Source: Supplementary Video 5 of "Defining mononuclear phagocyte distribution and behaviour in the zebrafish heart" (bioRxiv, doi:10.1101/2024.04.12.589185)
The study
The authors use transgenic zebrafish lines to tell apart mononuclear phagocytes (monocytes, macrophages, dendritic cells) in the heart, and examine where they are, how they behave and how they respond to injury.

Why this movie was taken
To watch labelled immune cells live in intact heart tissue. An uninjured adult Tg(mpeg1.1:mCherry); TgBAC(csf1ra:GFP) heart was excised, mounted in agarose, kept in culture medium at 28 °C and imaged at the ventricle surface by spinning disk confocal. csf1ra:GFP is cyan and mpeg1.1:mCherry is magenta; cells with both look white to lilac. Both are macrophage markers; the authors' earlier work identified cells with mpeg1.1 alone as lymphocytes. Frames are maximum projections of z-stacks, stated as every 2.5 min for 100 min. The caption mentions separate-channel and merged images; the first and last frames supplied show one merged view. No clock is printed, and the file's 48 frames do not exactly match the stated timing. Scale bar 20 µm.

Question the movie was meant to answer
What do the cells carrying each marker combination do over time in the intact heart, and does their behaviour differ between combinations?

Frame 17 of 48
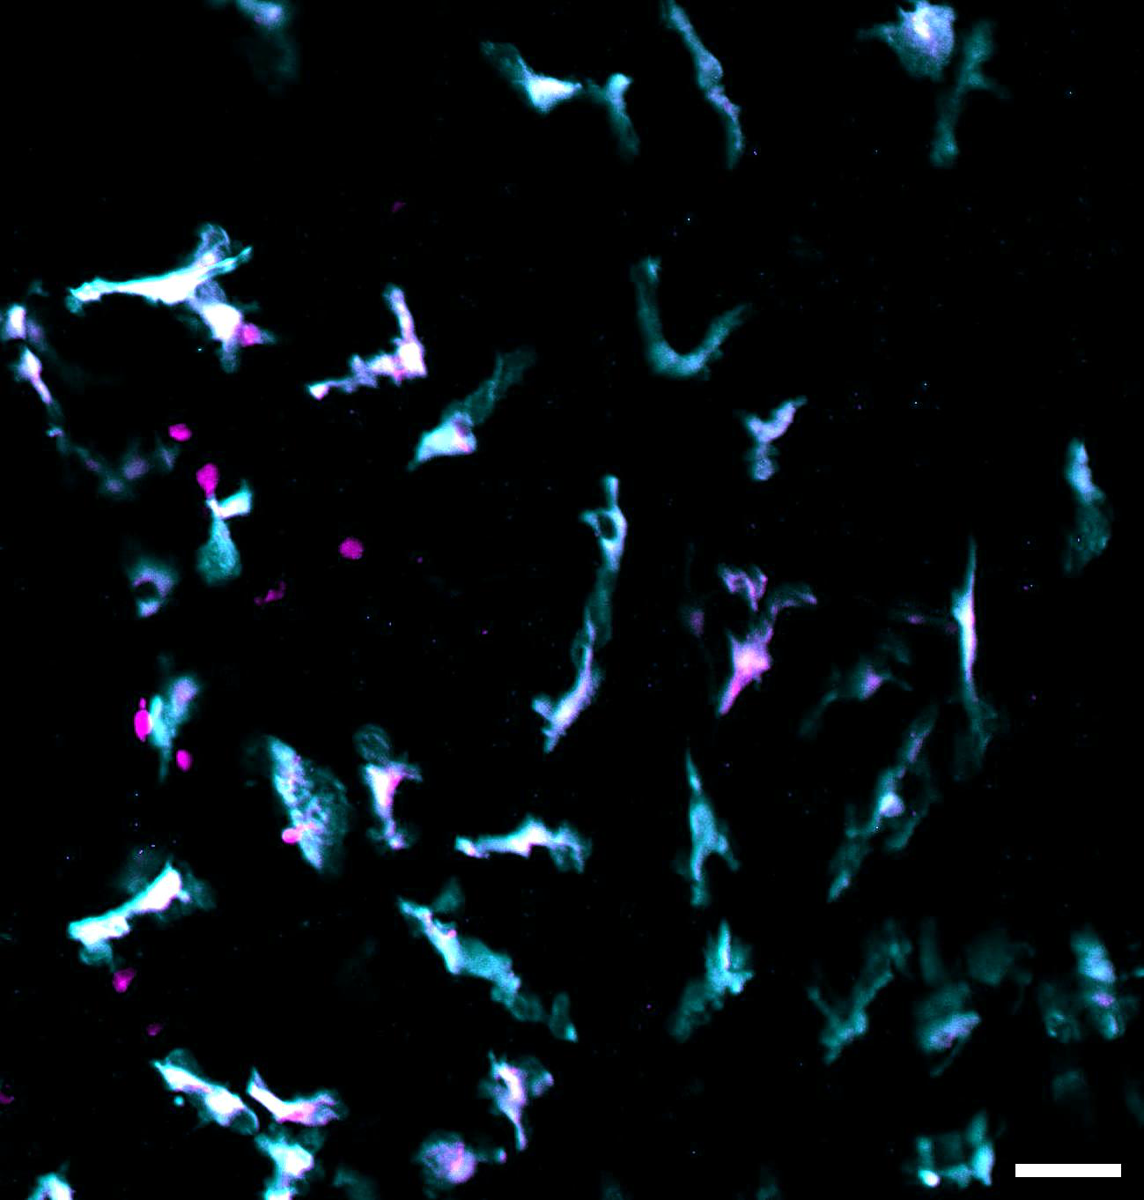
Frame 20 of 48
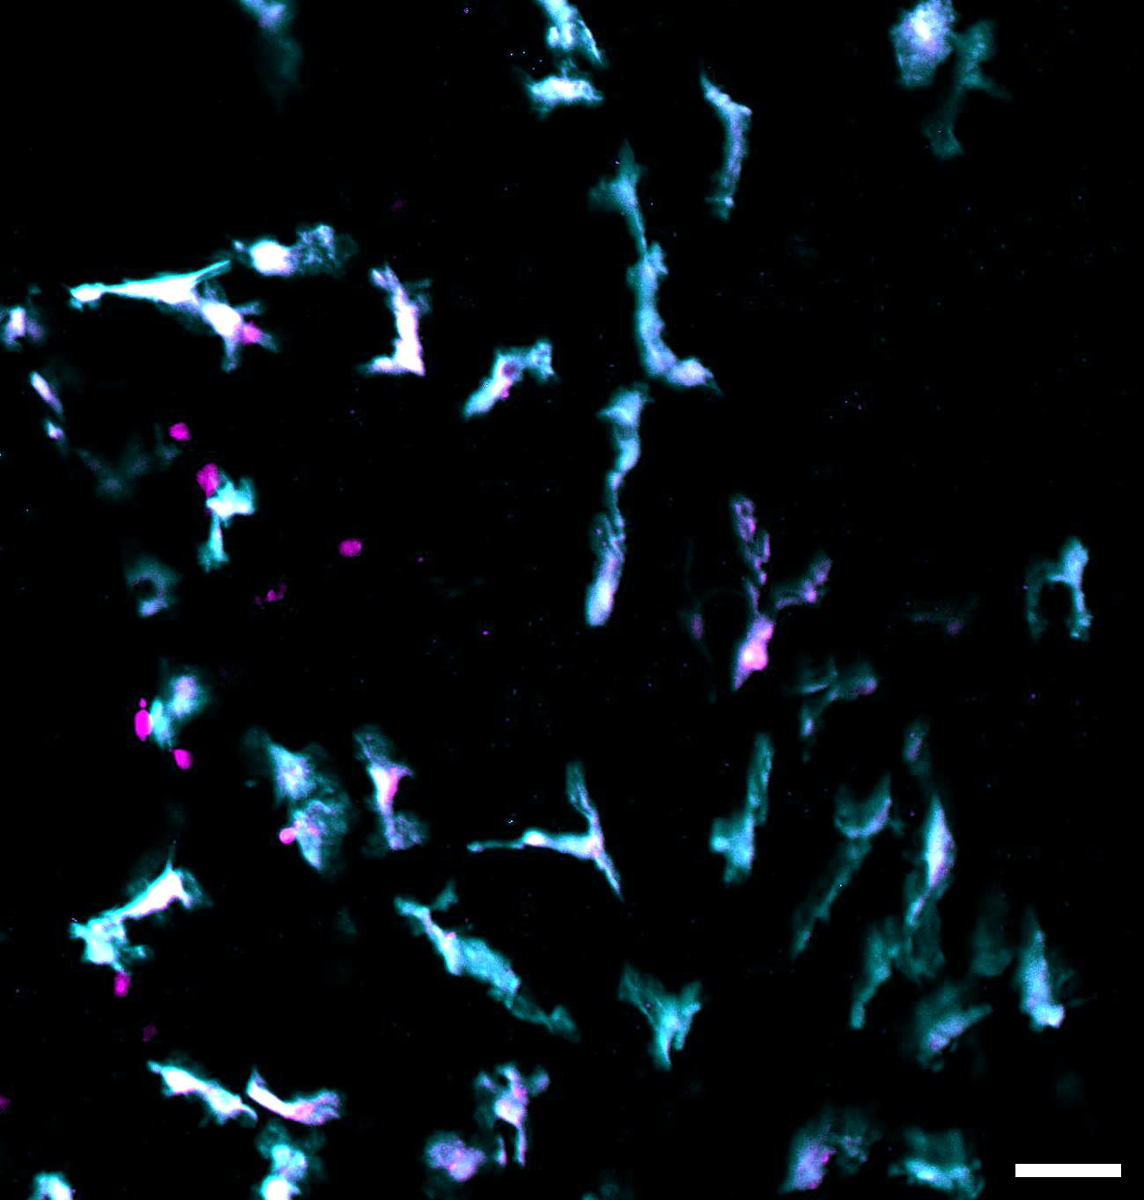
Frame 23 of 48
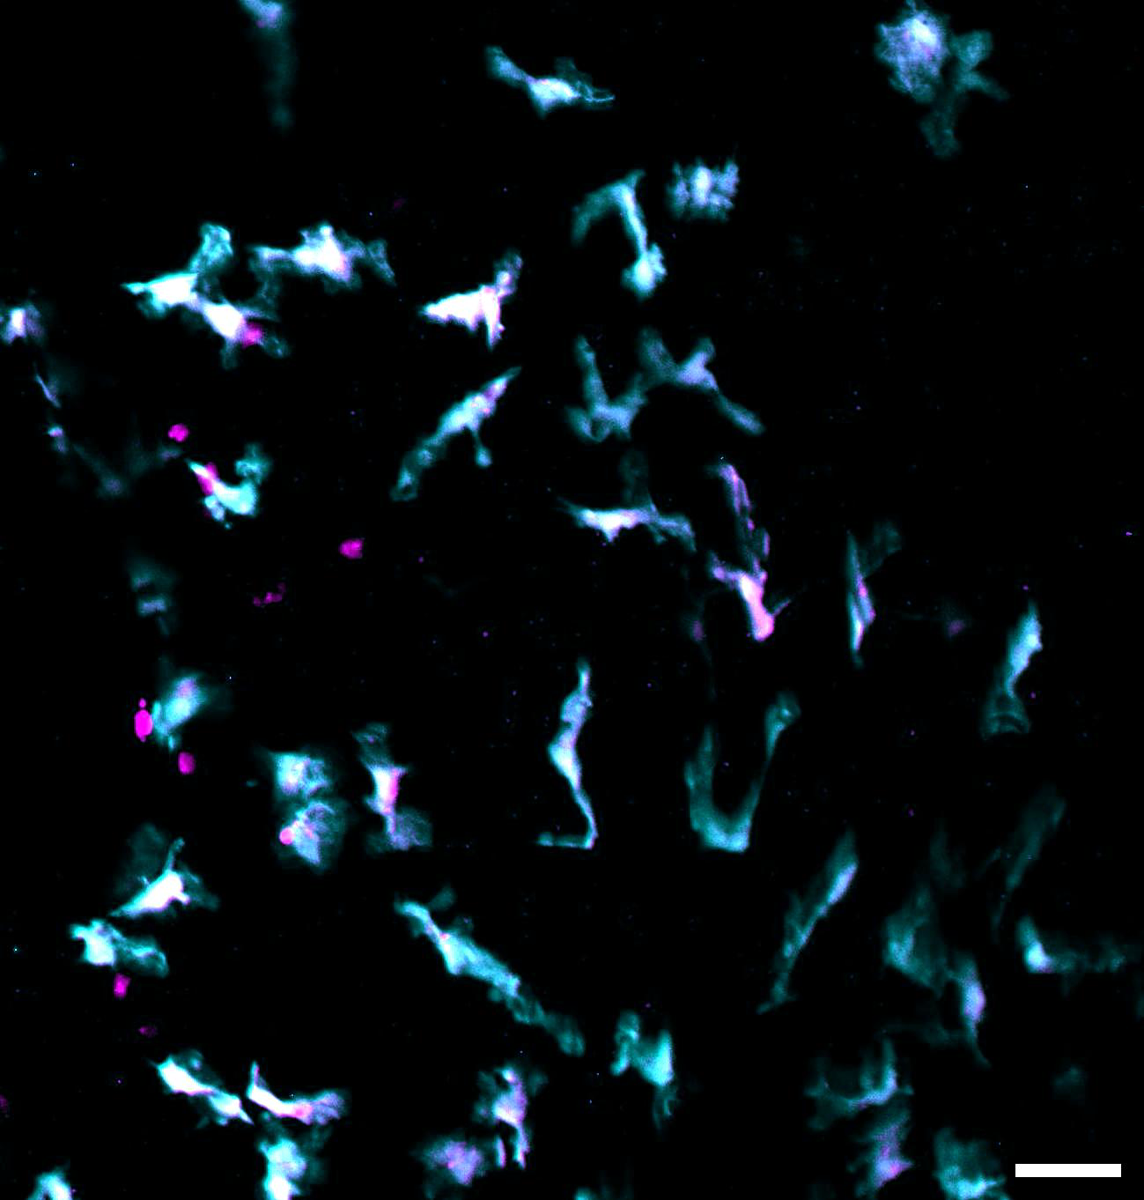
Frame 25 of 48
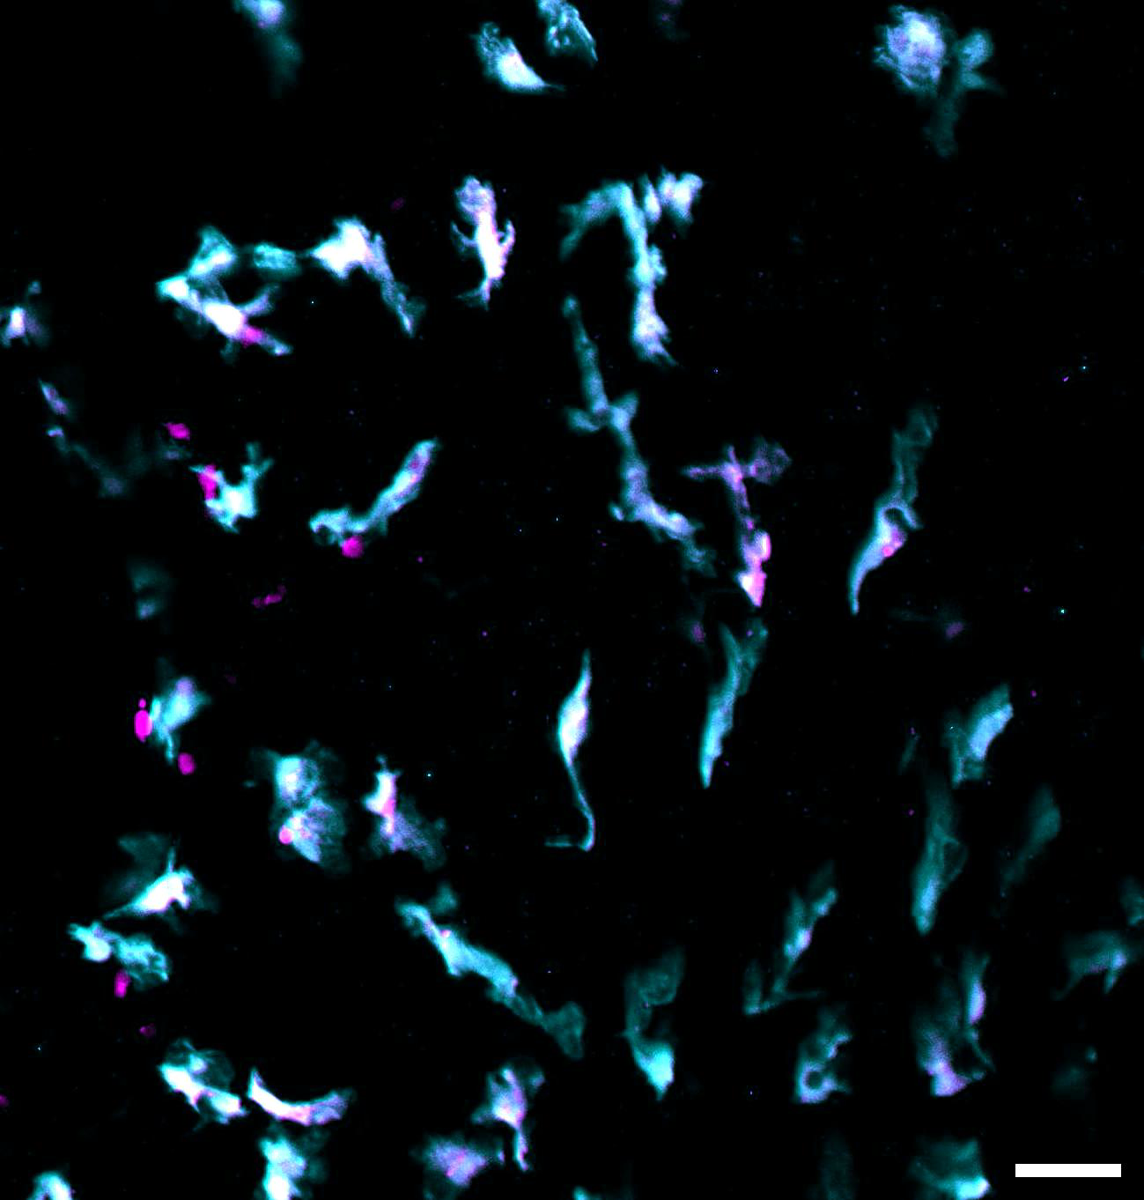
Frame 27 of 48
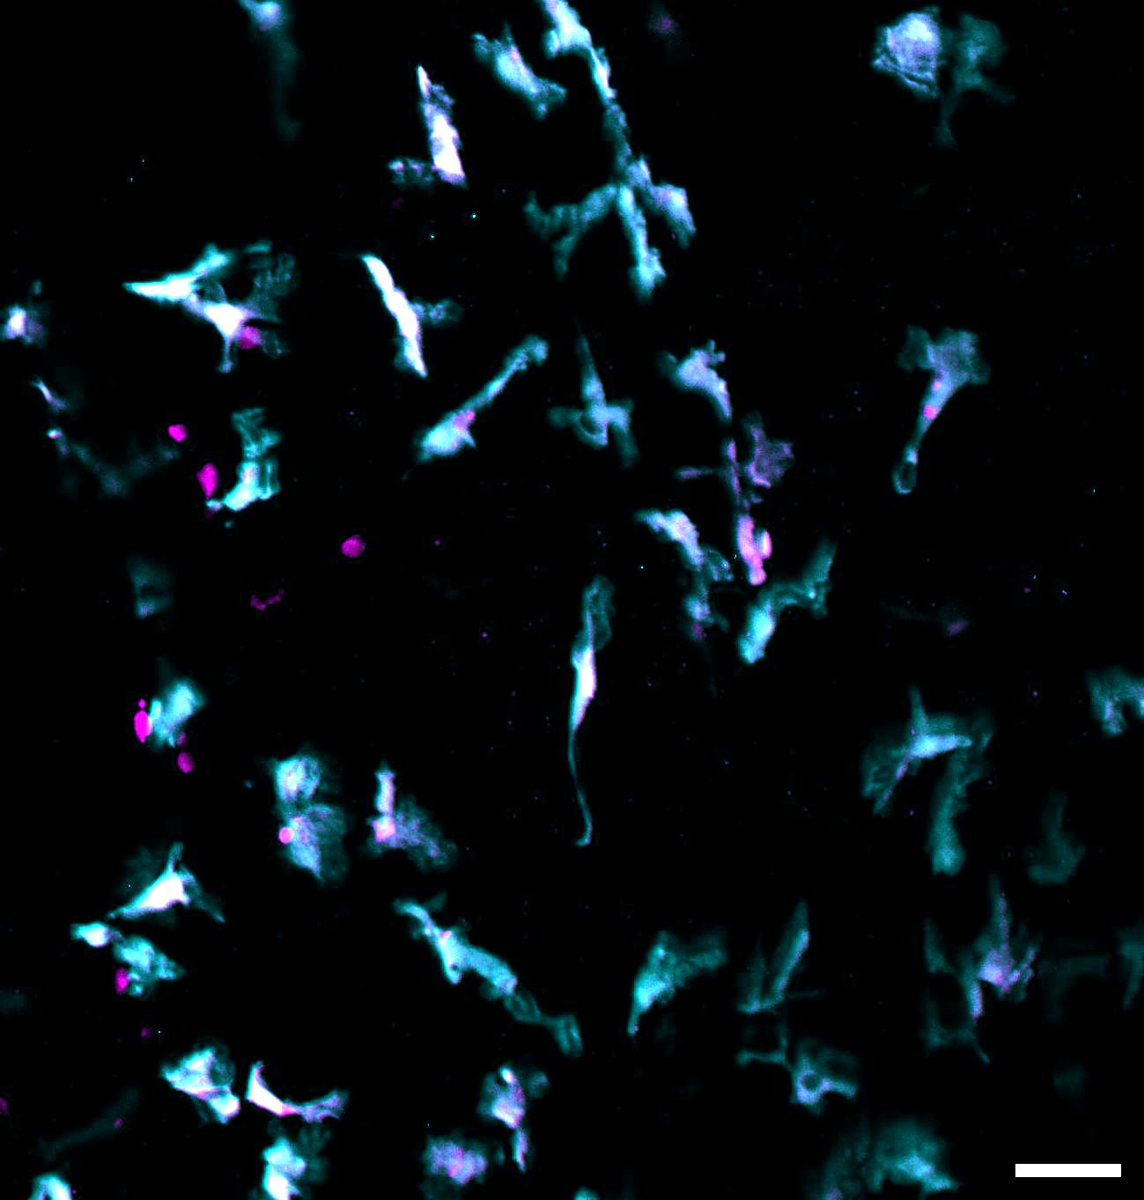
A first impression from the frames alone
The mCherry-rich spot may have been acquired beside a fading mCherry-dominant cell. Seen: a GFP-rich macrophage close to that fading, stationary mCherry-dominant cell already shows an mCherry-rich spot at about frames 17-22. A macrophage with such a spot then leaves the area (25 onward) and keeps it over long travels. Inference: if these are one cell, the spot predates frame 25 and arose close to an mCherry source, so nibbling or uptake is plausible. Established: acid compartments dim GFP more than mCherry, so the cell's own lysosome gives the same appearance. Identity across frames 22-25 is uncertain.

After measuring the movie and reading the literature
Macrophage carried its red spot before the encounter
A roaming heart macrophage seemed to pick up a red spot beside a stationary red cell, but tracking this one cell backwards indicates that it already carried an equally bright red spot of similar size some 57 micrometres away, before it arrived.

Macrophages on the zebrafish heart surface roam among stationary cells rich in mCherry. The first reader saw a red spot in a macrophage beside one such fading cell and proposed that it had been nibbled from it. That predicts a spot-free macrophage beforehand.

What could not be tested comes first: there is no lysosome dye, no raw z-stack and no donor-exclusive label, so the spot's nature and ultimate origin stay open. Everything below concerns one macrophage and one encounter.

The spot is real. At frames 17-22 its red/green ratio is mostly 1.5-2.2 in a host whose body is at 0.14-0.42. No competitor takes the cell's place over frames 22-25, and a spot leaves with it and is seen to the end, weakly at frames 37-40 and 42-43.

Backward tracking answers the question. The cell comes from a spindle at frames 9-15, which comes from a cell entering from the upper right. At the risky steps, frames 7-9, these links are shorter than the swapped ones. In 7 of 7 frames before the approach the cell already shows a red spot, with ratio 2.0-3.2 and excess 121-162, against 121-186 in clear later frames, and of similar size. At frames 1-6 it lies 57-65 um from the supposed donor. Comparable spots are uncommon: 0-3 of 11-21 GFP objects per frame. This meets the first reader's own refutation test. The host's closest resolved gap to the donor soma is 5-6 um.

Against a simple story, the spot is unresolved or ambiguous at frames 8-9 and 11-16, where the spindle saturates and a 1.5-2 pixel channel offset paints false magenta edges. One spot is therefore inferred from one cell. The donor's fading partly matches the field-wide loss of mCherry but is faster at frames 11-17.

The likeliest explanation is a lysosome-like compartment in a cell that makes both proteins, since mCherry persists in acid (PMC3931630) and zebrafish macrophages carry debris in lysosomes (PMC4819607). An older meal or an autofluorescent granule (PMC8973892) remains possible. Proof of transfer would need exclusive labels, as in PMC7181839.

One weak opening remains: a small red fragment touches the host's front at frame 8 and is gone at frame 9; a retracting process explains it as well.

The paper classifies movement only; Fig. 4D shows comparable spots without comment. Conclusion: real spot, wrong timing, ordinary biology.

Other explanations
1) The only spot was taken from the mCherry-dominant soma at f8-22 (first reader): about 5%. For: the host comes within 5-6 um, and the spot is unresolved for part of that time, so replacement cannot be strictly excluded. Against: a like spot is seen before; mask gap stays 5-6 um or more. 2) A small mCherry-rich fragment, separate in projection, picked up at f8-9 in addition: about 8%. For: seen at f6-8 (f7 877,590; f8 839,608), touches the host's front at f8, gone at f9. Against: one frame step; a thin process could retract; projection only. 3) Autofluorescent granule: about 15%. For: known in microglia (PMC8973892); spot stays bright while mCherry fades. Against: peak R is near saturation, so bleaching resistance cannot be measured. 4) Older meal of an mpeg1.1-positive cell before the movie: about 25%, overlaps with a lysosome-like compartment and cannot be excluded. 5) Channel-offset artefact: explains magenta edges on saturated spindles at f10-16, but not the round spots at f1-7 and f25-47, which survive registration.

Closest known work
Nearest: PMC3931630 (opened): mCherry is acid-resistant and persists in lysosomes; same colour logic, but fusion proteins in cell lines. PMC4819607 (opened): zebrafish macrophages hold phagocytosed debris in lysosomes, wild-type cells reverting to normal shape within 4 h; larval brain, LysoTracker. PMC7181839 (opened): zebrafish trap:GFP osteoclasts take up osterix:mCherry particles, shown live and with transplantation; the standard that this movie lacks. PMC8973892 (opened): autofluorescent granules as a pitfall. PMC8850298 (not opened): trogocytosis review. Left as new: only that one adult heart macrophage carries such a spot while roaming, a minor detail.

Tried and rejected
Acquisition at f17-22: rejected because a like spot is present at f1-7. Swapped identities at f7-9: rejected by link lengths and shape. Seeing the spot in the spindle at f10-15: unregistered peaks there were largely saturation plus channel offset. Host-body R/G at f32-33 (1.21, 1.27): not body values, since the spot sits on a thin bleb. Soma peak search after f20 often lands on other signal, so mask gaps after f19 are not relied on. First scale-bar reading of 128 px was contaminated; 105 px used; a check distances used 107 px (2% difference). Positive control: the same registered measurement finds the obvious f25-33 spot and the f1-6 spot; the stricter census filter misses the host at f21 and f33, so its 0-3 per frame is a lower bound.

